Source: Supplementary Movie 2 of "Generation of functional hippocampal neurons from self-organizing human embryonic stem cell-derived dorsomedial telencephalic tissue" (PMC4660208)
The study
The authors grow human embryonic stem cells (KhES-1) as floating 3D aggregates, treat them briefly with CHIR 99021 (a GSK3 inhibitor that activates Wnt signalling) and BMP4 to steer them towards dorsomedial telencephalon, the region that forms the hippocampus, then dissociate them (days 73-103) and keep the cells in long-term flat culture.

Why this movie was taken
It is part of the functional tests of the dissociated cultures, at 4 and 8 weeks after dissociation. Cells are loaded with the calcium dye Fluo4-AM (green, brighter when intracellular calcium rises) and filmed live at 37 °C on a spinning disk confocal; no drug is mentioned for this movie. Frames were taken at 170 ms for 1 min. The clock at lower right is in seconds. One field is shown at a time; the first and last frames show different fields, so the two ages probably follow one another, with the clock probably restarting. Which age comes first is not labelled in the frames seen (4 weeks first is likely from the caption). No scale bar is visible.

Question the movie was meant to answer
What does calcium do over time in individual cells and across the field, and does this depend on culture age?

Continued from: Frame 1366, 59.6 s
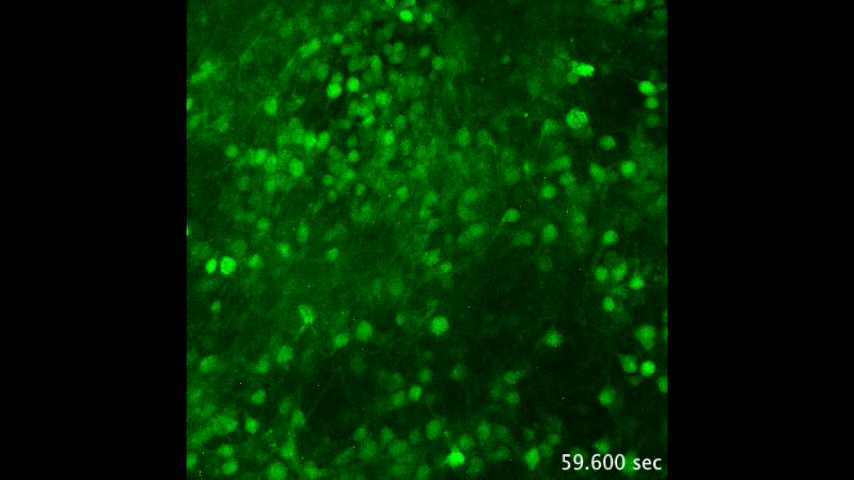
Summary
These hippocampal-type neurons, derived from human stem cells, generate spontaneous calcium signals, and the older culture adds a strong shared rhythm. In the 4-week field (clock 0.1-59.8 s), single somata raise and clear calcium mostly out of step. Steep jumps decay by half in typically one to two seconds, or stack into plateaus, as in the long-process cell that jumps at 6.5 s and is back at rest by about 31 s. How many cells are active waxes and wanes slowly, and at 48.1 s about 20 of nearly 70 active cells jump together, once.

In the 8-week field (clock restarted, 0.2-59.6 s), many somata and the fibrous mat around them rise together within about 0.3-0.6 s and recover within about a second. About 44 such bursts pass in the minute, 1.2-1.8 s apart. Some cells also hold calcium high for seconds.

Spikes opening voltage-gated calcium channels, spread by excitatory synapses and reversed by pumps and exchangers, probably explain the shared bursts. Fluo4 shows neither spikes nor synapses directly, but in the same study's companion movie one soma's repeated transients stop under local tetrodotoxin and return afterwards, so spikes drive at least that kind of transient.

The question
The movie answers this largely for these two fields. Individual cells cycle calcium spontaneously in both: at 4 weeks throughout 0.1-59.8 s, and at 8 weeks in plateau cells such as the elongated soma at the dense group's edge, near rest at 9-16 s and bright from 17.0 to 31 s.

Across the field, activity is mostly unsynchronised at 4 weeks, where pairs of somata are on average nearly uncorrelated on the time scale of a burst (about 0.03), and repeatedly shared at 8 weeks (about 0.6). Peaks at 0.2, 1.4, 2.6 and 3.8 s against troughs at 0.8, 2.0 and 3.5 s show this best. Light from the out-of-focus mat adds to the 8-week figure, since only about half of the somata swing clearly more than their surroundings.

Dependence on age is suggested, not established: there is one field per age, and density and dye loading may differ. A similar change, from unsynchronised cells at 16 days to synchronised bursts at 30 days, was reported for human cerebral organoid cells dissociated into flat culture (PMC6739638).

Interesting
First, cells tune in and out of the 8-week rhythm. During its bright episodes (17.0-31 and 38.9-54 s) the elongated edge soma follows most bursts with large swings, yet bursts at 32.0-37.1 s barely move it. I am confident of the switch, not the mechanism: an up-state of its membrane, or a change in its synaptic input, could explain it. Patch recording during imaging would separate them.

Second, the 4-week culture is not wholly uncoupled. The partial event at 48.1 s, and the lull after 52 s when the active share falls from about two thirds to a quarter, could be an immature network burst or slow modulation. I am fairly sure both happened, less sure why; longer recordings with and without synaptic blockers would tell.

Third, bursts every 1.4 s end within about a second, which could reflect inhibition, adaptation or transmitter depletion. The timing is secure, the cause a guess. In the organoid-derived cultures, blocking AMPA/kainate receptors abolished synchronised bursts and blocking GABA-A receptors raised activity (PMC6739638). In other human stem cell networks, synchronous cells varied in their response to gap junction blockers (PMC5845705), so electrical coupling deserves a test here too.

